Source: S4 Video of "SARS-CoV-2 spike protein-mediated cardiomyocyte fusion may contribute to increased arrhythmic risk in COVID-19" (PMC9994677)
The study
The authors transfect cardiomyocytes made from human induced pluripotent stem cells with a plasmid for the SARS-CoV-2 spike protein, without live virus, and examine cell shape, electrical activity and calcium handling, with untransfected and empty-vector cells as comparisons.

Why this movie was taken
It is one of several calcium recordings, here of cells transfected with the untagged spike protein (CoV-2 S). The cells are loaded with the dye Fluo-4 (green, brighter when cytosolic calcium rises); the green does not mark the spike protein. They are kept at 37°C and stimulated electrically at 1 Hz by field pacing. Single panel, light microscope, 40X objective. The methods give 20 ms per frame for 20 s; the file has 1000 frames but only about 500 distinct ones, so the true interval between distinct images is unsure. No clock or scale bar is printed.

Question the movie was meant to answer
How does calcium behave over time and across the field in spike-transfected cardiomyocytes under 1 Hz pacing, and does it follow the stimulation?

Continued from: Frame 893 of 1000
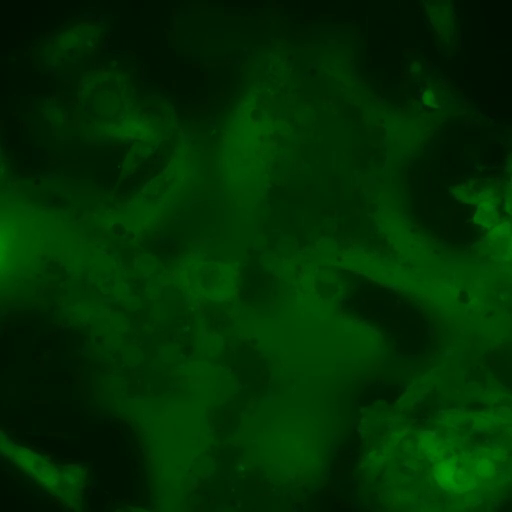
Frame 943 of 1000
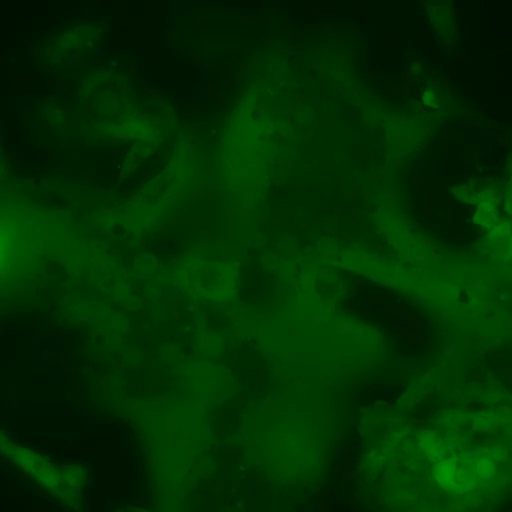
The sheet fires its eighteenth release and clears it, with no new calcium wave. Fluo-4 peaks at 901 in the left-hand patch, polygonal cell, central sheet and piled-up clump together and falls continuously to 943, with the next rise not yet evident. Seventeen intervals average 50.0 file frames, so one-to-one capture at 1 Hz remains the likeliest reading; with no stimulus mark, it is inferred from regularity.

The wave's starting site flares with the beat again, peaking at 901-903, slightly stronger than on the beat before, and fades without spreading. The rest of the territory also rises a little more than on earlier beats. A few of its nucleus-like bodies have clearer outlines at 943 than at 893, as expected if calcium is again entering them with each beat, though a focus shift could contribute.

This gradual return favours stores refilling after the wave over a lasting loss of excitation. It also restores the pattern of local flares that preceded the wave.

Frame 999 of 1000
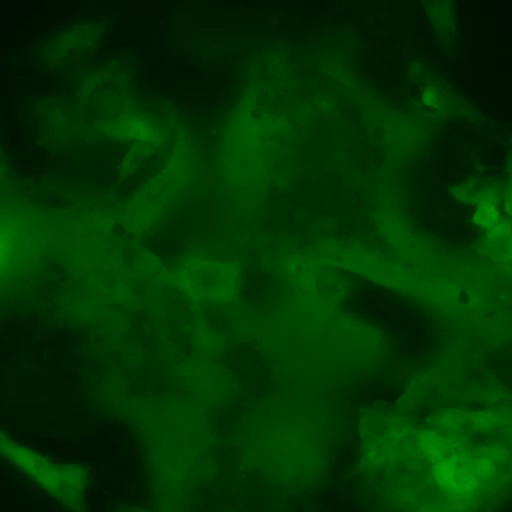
The sheet clears its nineteenth release and fires a twentieth as the recording ends. Fluo-4 peaks at 951, falls to its lowest at 993 and rises by 999 in the left-hand patch, polygonal cell, central sheet and clump together. At 999 the patch edge is pulled straight, so the cells are contracting. Nineteen intervals average 50.0 file frames, making one-to-one capture at 1 Hz likely, though with no stimulus mark.

The cell above the spindle-shaped cell beats normally on both releases, to almost the same level. The site at the foot of the sheet makes a small release between beats, around 975-989.

The wave's starting site flares with the beat at 947-951. It then begins its next rise at 989-993, slightly before the sheet, and a second spot at the left margin lights by 997. The site has thus regained enough calcium to release without waiting for the pulse, although the movie ends too soon to show whether it spreads. The territory's own paced rise has climbed back to about half its size before the wave. Overall, the sheet keeps a regular beat, while one probable syncytium flares locally on most beats and once lets a flare grow into a slow wave, whose link to spike remains untested here.

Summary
These cardiomyocytes release calcium together on each beat, probably when an action potential opens L-type channels and ryanodine receptors fire. SERCA and the sodium-calcium exchanger then probably clear it over most of the interval. At 20 ms per file frame, Fluo-4 rises once per second from 0.9 s (frame 45) to 20 s. The left-hand patch, polygonal cell, central sheet and clump reach half-rise within about 30 ms of each other. Cell edges pull farthest just before the Fluo-4 peak and relax before it has fallen far.

On top of the beat, small sites release on their own. A nucleus-sized spot in the upper central sheet flares on seven of the first eight beats, once about a quarter of a second late. Other sites flare in the left-hand patch and at the foot of the sheet, and the cell above the spindle-shaped cell twice stays high for a whole beat (frames 147-213 and 599-653).

At 8.9 s (frame 447), the upper spot's flare fails to stop and becomes a slow calcium wave. It spreads at about two and a half nuclear widths per second and reaches the lower border near 12.4 s (frame 620). Its cytoplasm clears in the order it filled, and nucleus-like bodies follow by about 14.3 s. The surrounding sheet keeps its beat throughout. The territory beat with the sheet before the wave; afterwards its paced rise nearly disappears, then climbs back to about half by the end, and the spot flares again from frame 847.

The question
Most of the sheet follows a regular beat: nineteen intervals average 50.0 file frames and vary by about 5 ms, so one-to-one following of 1 Hz is very likely. No stimulus mark is visible, but the study's untransfected and mock recordings show the same 50-frame interval.

Calcium is not uniform across the field. Local flares and one slow wave occur while pacing continues, and the wave's territory temporarily loses its paced response. In the untransfected and mock recordings, local beat size typically varies by about 1% between beats, against about 8% here, although the weaker dye response here adds noise. Two other spike recordings show local flares and, in one, a similar slow wave. This points to an effect of transfection with spike, but spike expression is not visible per cell, so this movie alone cannot attribute either behaviour to it.

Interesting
1. One continuous wave crosses more than ten nucleus-like bodies (frames 493-695), suggesting a syncytium. In other work, spike-expressing iPSC-derived cardiomyocytes fuse into syncytia with nuclei in clusters or rosettes (PMC8610601), but coupled or piled-up cells could look similar. I am fairly confident. Membrane, nuclear and spike staining of this field, with empty-vector controls, would test it.

2. The wave grows from a site that normally flares and stops. It skipped the eighth beat, then launched the wave on the ninth, so an extra second of store filling may have turned a local flare into a spreading one. Afterwards it was silent for about eight beats before flaring again. Leaky ryanodine receptors or overloaded stores could underlie this; one wave leaves confidence low to moderate. Longer recordings, caffeine to measure store content, voltage dye, and ryanodine-receptor or IP3-receptor blockers would test it and the lost paced response.

3. Nucleus-like bodies fall to half their rise 0.1-0.5 s after nearby cytoplasm, and stay above rest up to about 0.9 s longer. Slower nuclear decay is known in paced rat cardiomyocytes, where calcium leaves largely through nuclear pores (PMC6373492). Prolonged nuclear calcium could alter calcium-dependent transcription. I am confident of the lag, less of its meaning. A nuclear-targeted calcium sensor with a DNA stain would test it.

